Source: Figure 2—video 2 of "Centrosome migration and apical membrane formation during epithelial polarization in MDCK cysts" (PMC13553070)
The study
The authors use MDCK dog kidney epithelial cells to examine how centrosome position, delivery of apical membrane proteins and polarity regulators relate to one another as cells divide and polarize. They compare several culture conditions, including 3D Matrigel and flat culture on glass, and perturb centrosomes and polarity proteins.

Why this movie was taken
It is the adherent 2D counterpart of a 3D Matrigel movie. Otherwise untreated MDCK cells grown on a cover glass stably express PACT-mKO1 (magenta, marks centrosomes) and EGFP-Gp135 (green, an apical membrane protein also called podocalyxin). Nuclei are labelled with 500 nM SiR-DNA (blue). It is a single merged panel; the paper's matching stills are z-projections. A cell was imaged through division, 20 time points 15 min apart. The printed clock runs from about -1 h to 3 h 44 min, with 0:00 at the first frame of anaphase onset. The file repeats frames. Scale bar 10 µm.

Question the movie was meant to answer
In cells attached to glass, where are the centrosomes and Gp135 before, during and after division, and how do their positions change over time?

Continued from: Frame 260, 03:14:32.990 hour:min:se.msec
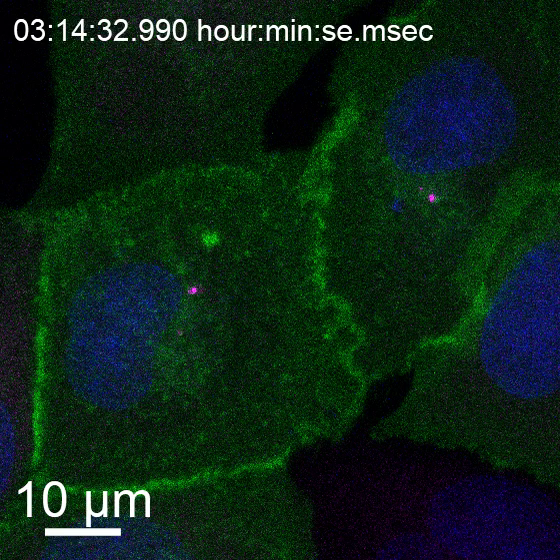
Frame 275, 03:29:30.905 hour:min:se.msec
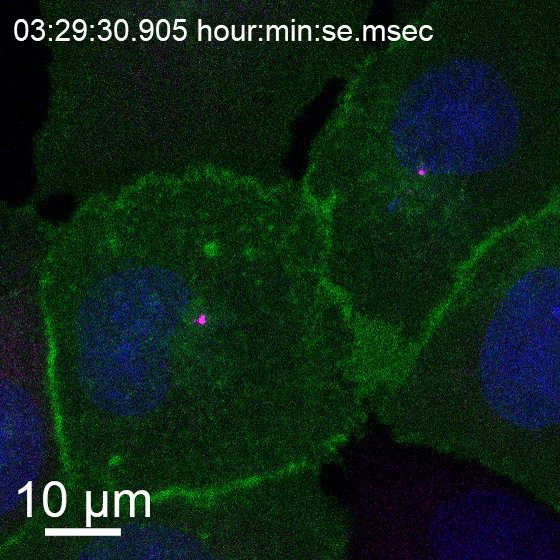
The daughters are sealing their sheet by overlapping at the corner where sister contact and neighbour meet. The dark slit there closes as a nearly uniform Gp135 sheet about 8 µm across appears. Two stacked Gp135-bearing lamellipodia would best explain its flatness, breadth and sudden appearance, although rapid delivery of Gp135 cannot be excluded. Both main PACT foci are about 20 µm from it, so it is not built around a centrosome. Meanwhile the leading daughter's broad Gp135 border resolves into a narrow line, while a new 5 µm gap opens at the trailing daughter's opposite corner.

The trailing daughter's main focus returns about 4 µm into the nuclear indentation, back to a now fainter Gp135 haze. Its partner is no longer separately visible, either rejoined or out of focus. The leading daughter's main focus reaches the nuclear edge, and its pair widens from 2 to 3 µm, continuing the reversible centriole motion. The main foci stay about 35 µm apart, showing no convergence. The internal Gp135 patch persists with little movement.

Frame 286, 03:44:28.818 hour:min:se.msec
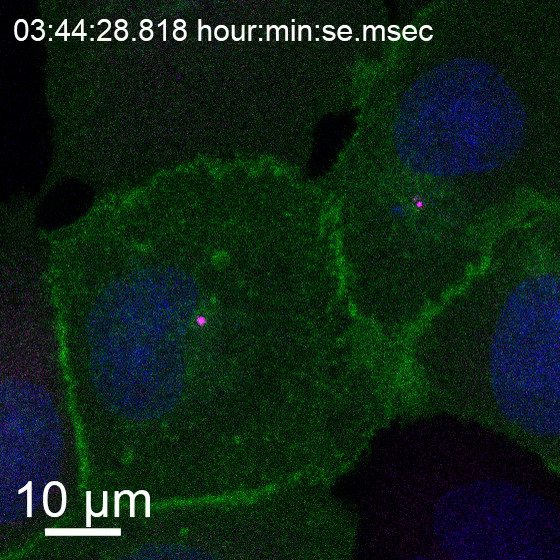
The leading daughter's centrosome slips back into its Gp135 haze while the overlapped corner is remodelled. Its main PACT focus moves about 4 µm off the nucleus, toward its faint partner, and the pair closes from 3 to about 1 µm. The haze and the micronucleus-like speck barely move, so the centrosome is roaming around a stable compartment. The trailing daughter's focus stays put.

The flat Gp135 sheet dims, becomes uneven and spreads into the neighbour's territory, while that neighbour's hole-facing edge is set back about 5 µm. Sliding, partly separating lamellipodia explain this better than a growing apical patch. The leading daughter's border with the same neighbour, narrow 15 min ago, is broad and jagged again. One gap shrinks as another enlarges.

By this last time point the main foci are about 33 µm apart, roughly 11 and 19 µm from the sister contact. Gp135 stays near the centrosomes and along the borders, but the sisters have formed no shared apical site.

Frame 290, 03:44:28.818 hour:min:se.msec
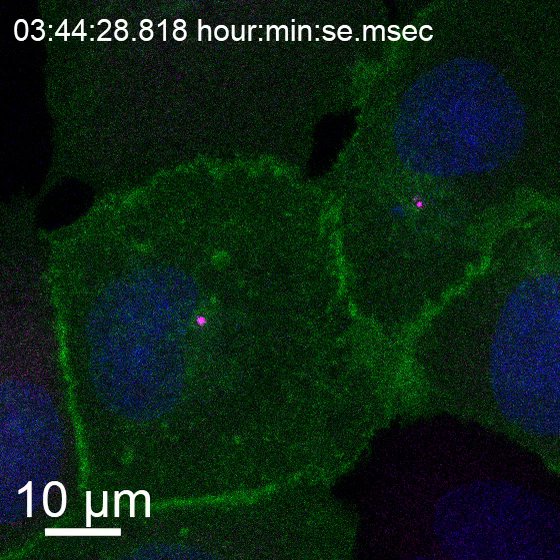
The daughters have not moved on: this is the same final time point repeated, with the clock still about 3 h 44 min after anaphase. The unchanged 33 µm between the main PACT foci therefore does not show that the centrosomes or borders have settled.

This endpoint does answer the movie's question for this one cell. Gp135 gathered around the centrosomes before division, left the spindle poles during mitosis and returned to the pericentrosomal region within about 15 min of anaphase. That pool was strongest at 30-45 min and has since faded to roughly a third of its excess. Each centrosome stayed near its own nucleus, still about 11 and 19 µm from the sister contact. In 3D MDCK culture, by contrast, podocalyxin passes through recycling compartments that move toward the intercellular bridge, then accumulates between the sisters (PMC4822036); in the companion Matrigel movie it concentrates there by 65-75 min, with both centrosomes within about 4 µm. On glass, the free upper surface probably already provides an apical domain, so no new one is needed between sisters. The merged view cannot confirm that, and later convergence remains possible.

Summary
On glass, this MDCK cell gathered Gp135 around its centrosomes before and after division, but not at the metaphase spindle poles, and its daughters built no shared apical site within 3 h 44 min. At -1 h, paired PACT foci 2.5 µm apart lay beside the nucleus in a faint Gp135 cloud, about twice the surrounding level. By -45 min, as chromatin began to condense, the cloud approached three times that level, probably vesicles gathered along microtubules. In mitosis (-30 to -15 min) the centrosomes became spindle poles about 12.5 µm apart, the clouds dispersed and the cell rounded, with Gp135 along its rim and in puncta. By 15 min the cell had divided, and Gp135 haze again lay near each centrosome, strongest at 30-45 min and then fading to about a third of its excess. The daughters respread and moved apart, probably by lamellipodial traction. Their centrosomes separated from 18 to about 41 µm by 1 h 30 min, then fell to about 33 µm by 3 h 44 min, each staying near its nucleus. The sister contact repeatedly opened, resealed and changed width, as expected for overlapping margins in motile cells.

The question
Partly answered. Before division, the centrosomes lie beside the nucleus and gather Gp135 (-1 h, -45 min). During division they occupy the spindle poles without tight Gp135 clouds, though one pole keeps a broad haze at -30 min. Afterwards they stay near the nuclei, usually with Gp135 haze nearby, while Gp135 also marks borders and spreads over the cell (15 min to 3 h 44 min). Neither centrosome moves to the sister contact: at the end they lie about 11 and 19 µm away, and no stable Gp135 patch forms there. In the companion Matrigel movie, Gp135 concentrates between the sisters by 65-75 min with both centrosomes within about 4 µm. Lateral positions are therefore clear for this one cell. The merged view cannot show whether the centrosomes lie beneath the upper surface, separate surface Gp135 from vesicles, or exclude later convergence.

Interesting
1. Daughter centrosomes resolve into bright and faint PACT foci whose spacing changes reversibly (2 to nearly 6 µm in one daughter), often without the Gp135 haze following. Centrioles may be loosely tethered beside a Golgi or recycling compartment. Confidence is moderate, because focus could hide a partner. Test: image centrin with Golgi and Rab11 markers in 3D, and disrupt the linker protein rootletin.

2. Gp135 borders switch between broad bands and narrow lines within 15 min. Overlapping lamellipodia are likelier than apical patches; confidence is moderate. Test: label sisters differently, add E-cadherin and F-actin markers, and inhibit Arp2/3.

3. A DNA-positive speck of about 2-3 µm² accompanies one daughter from 30 min to the end, sometimes touching its nucleus. Faint DNA clumps lay near one pole at -15 min, so unaligned chromosomes may have formed a micronucleus. However, the mother already shows two faint cytoplasmic specks at -1 h, so it may predate this division or be dye in vesicles. Confidence is low. Test: H2B and lamin markers, tracking through mitosis, and dye-free controls.

